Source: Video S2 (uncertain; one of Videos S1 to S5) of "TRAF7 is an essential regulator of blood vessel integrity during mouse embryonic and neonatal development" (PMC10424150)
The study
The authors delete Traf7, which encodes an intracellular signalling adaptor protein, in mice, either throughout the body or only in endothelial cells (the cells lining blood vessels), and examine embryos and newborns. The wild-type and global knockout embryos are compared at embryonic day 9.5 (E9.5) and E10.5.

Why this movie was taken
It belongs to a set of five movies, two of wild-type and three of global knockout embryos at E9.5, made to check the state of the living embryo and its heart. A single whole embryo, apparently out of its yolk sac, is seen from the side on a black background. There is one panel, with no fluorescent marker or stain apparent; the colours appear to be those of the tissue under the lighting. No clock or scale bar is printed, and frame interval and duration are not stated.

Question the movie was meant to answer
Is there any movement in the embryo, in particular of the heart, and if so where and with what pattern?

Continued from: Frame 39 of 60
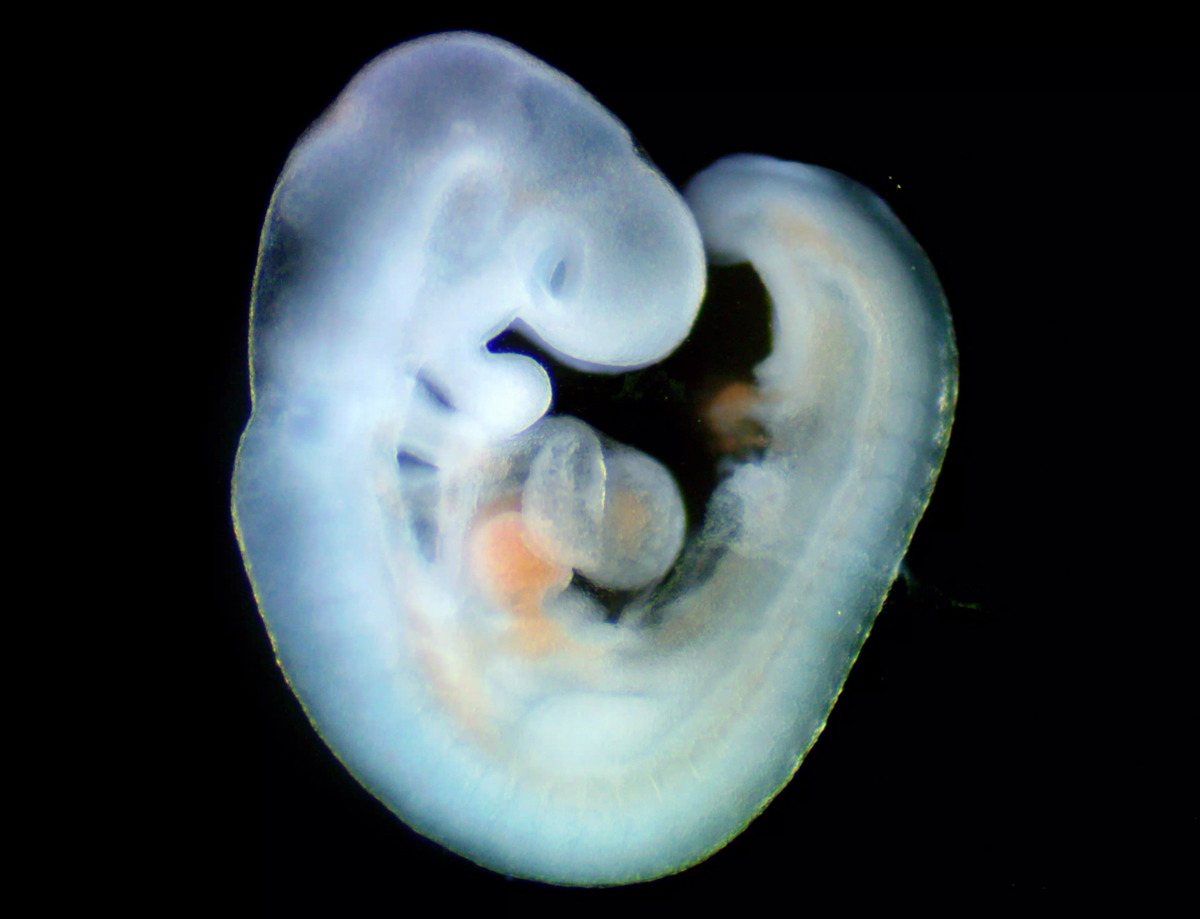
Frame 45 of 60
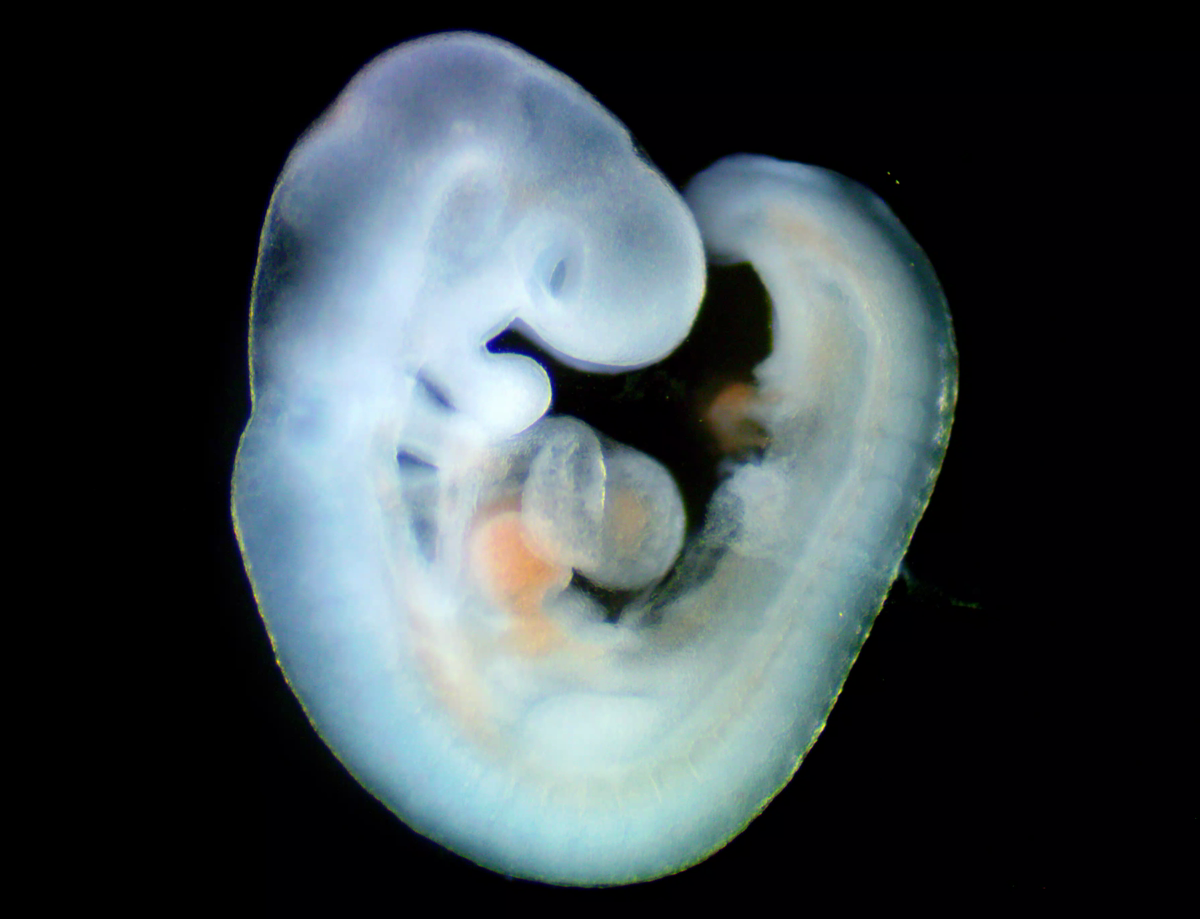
The heart completes one more full beat and is resting again. The upstream red-cell pool starts to deepen first, while the ventricular free wall has hardly moved. Then the sinoatrial neck pinches, the atrium loses about 6% of its red-cell area, and the ventricle's caudal margin draws in as its free wall bulges out. By the end the neck is open, the upstream pool is pale, the atrium is loaded and the ventricle has its resting outline.

The inflow moving ahead of the ventricular free wall has now been seen in several beats, which supports contraction spreading from the venous pole toward the ventricle. The lag is less than one frame, so it shows order better than speed.

The unchanged beat argues against progressive failure, since a weakening pump would be expected to back blood up into the atrium and inflow. Instead, the resting pool in the inflow has become slightly paler over the movie so far, and the ventricular core slightly redder. That could mean a small net forward transfer of blood, but it does not measure output. Genotype stays open.

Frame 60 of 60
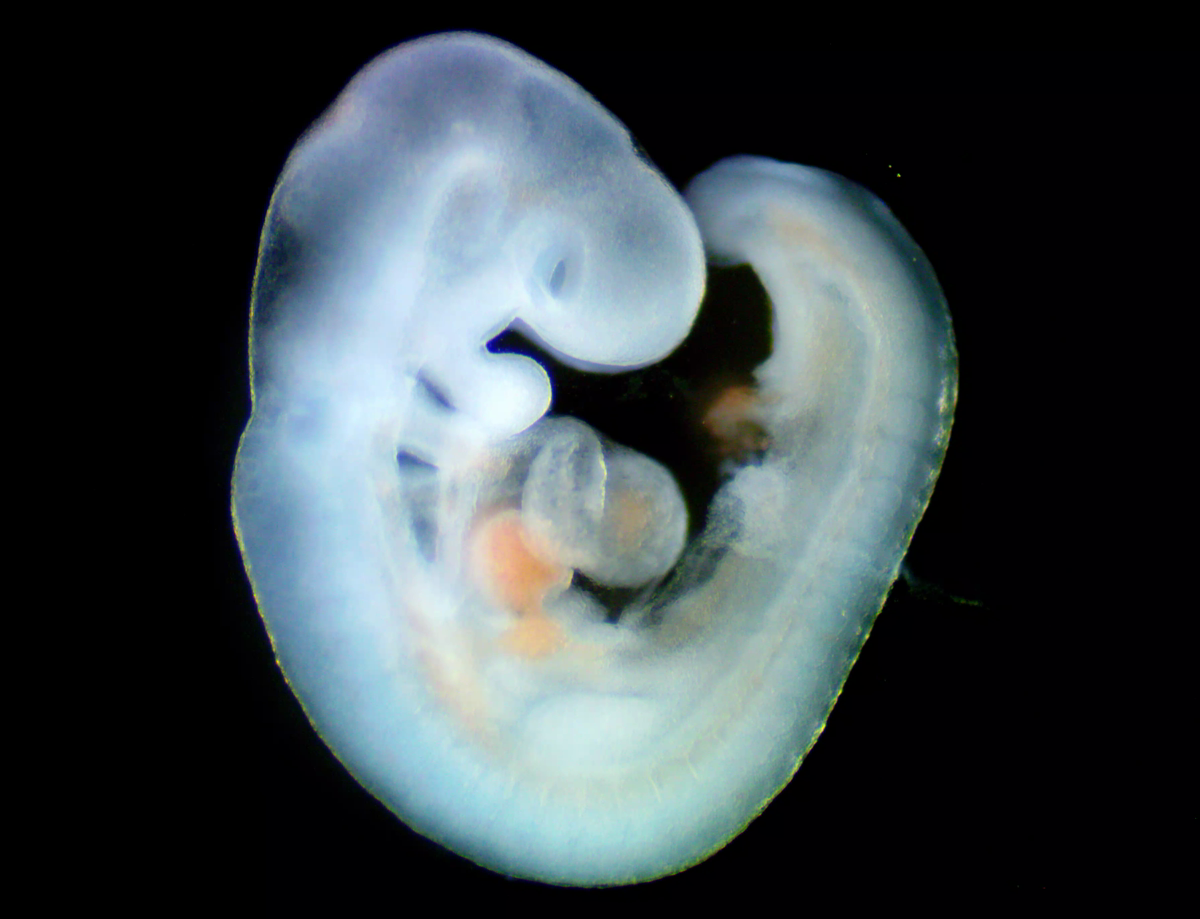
The heart is still beating in the last frame. It makes two complete beats in this interval, rests with the neck open for several frames, and is caught in the final frame starting another. In that frame the sinoatrial neck pinches over a deeply coloured upstream pool, the ventricle's caudal margin draws inward and its free wall moves outward. The pool had already begun to deepen one frame earlier, while the free wall was still at rest, so the inflow leads again.

Fast tightening followed by slower relaxation and a quiet pause fits active myocardial shortening better than passive sloshing. The atrium is probably squeezing some blood back through the still valveless inflow and some forward toward the ventricle, but the frames do not show flow direction in single cells.

The embryo's visible movement is thus a regular, small-stroke heartbeat that involves inflow, atrium and ventricle, with no obvious decline. Each inflow contraction is accompanied or closely followed by a ventricular one, which fits intact conduction from atrium to ventricle, although no electrical signal is recorded. Effective output and genotype remain unresolved.

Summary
In a mouse heart at about E9.5, pacemaker cells near the inflow normally start a contraction that spreads through atrium, ventricle and outflow, while cardiac jelly and cushions limit backflow. Here the living heart beats regularly. Ten beats begin during the movie, around frames 2, 8-9, 15, 21, 28, 34, 40-41, 46-47, 53 and 59-60, an average of 6.4 frames apart. In each, the sinoatrial neck pinches over a deepening red-cell pool and the atrium loses about 3-6% of its red-cell area. The ventricle's caudal margin draws in while its free wall bulges out. Onset takes about one frame and recovery two to three, followed by a quiet pause. Frames 5, 7, 14, 27, 39 and 45 all fall in that resting phase.

The ventricular movement is small but far above flicker. Its opposed wall movements fit active contraction better than passive filling, although displacement by the atrium may add to it. The beat does not fade. Head and trunk stay still, and the torn belly stump drifts slowly without pulses, probably passively.

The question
Largely answered. Yes, there is movement, and it is a regular heartbeat involving inflow, atrium and ventricle: compare frames 3, 9, 22, 41 and 60 (contracting) with 7, 14, 27, 39 and 45 (resting). The upstream pool changes slightly before the ventricular free wall in all nine complete beats, by about 0.4 frame on average. Frames 8, 40, 46 and 59 show this most directly. That order fits conduction from the venous pole to the ventricle, but the lag is below one frame and no electrical signal is recorded. Cultured whole embryos at E9.5 average about 109 beats per minute (PMC3229565), but without a frame interval this heart's rate cannot be compared. Flow into the arch arteries is not visible. The study's four other embryo movies also show rhythmic heart motion, so beating alone does not identify this embryo as wild type or knockout.

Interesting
1. The ventricle narrows between its caudal and cranial margins while its free wall moves outward. The muscle may shorten unevenly around a thick, jelly-filled wall, or the whole chamber may be pushed by the atrium. I am confident of the movement, less of its cause. Fast optical coherence tomography of lumen and wall would separate these.

2. The red-cell pool upstream of the neck deepens as the atrium loses red-cell area, with the clearest loss at its cranial rim. Backflow through the valveless inflow is a likely reading, and strong retrograde flow is known in E9.0 mouse hearts (PMC7712379). Blood could instead be arriving from the veins against a closed neck. Confidence is moderate. Red-cell tracking or Doppler imaging would show direction.

3. Over the movie the resting inflow pool becomes paler, while the faint ventricular core becomes slightly redder, by more than the colour drift of head or trunk. This may be a small net forward transfer as venous return dwindles without the yolk sac, or red cells collecting in the ventricle. Confidence is low. Longer imaging with red-cell tracking would tell.

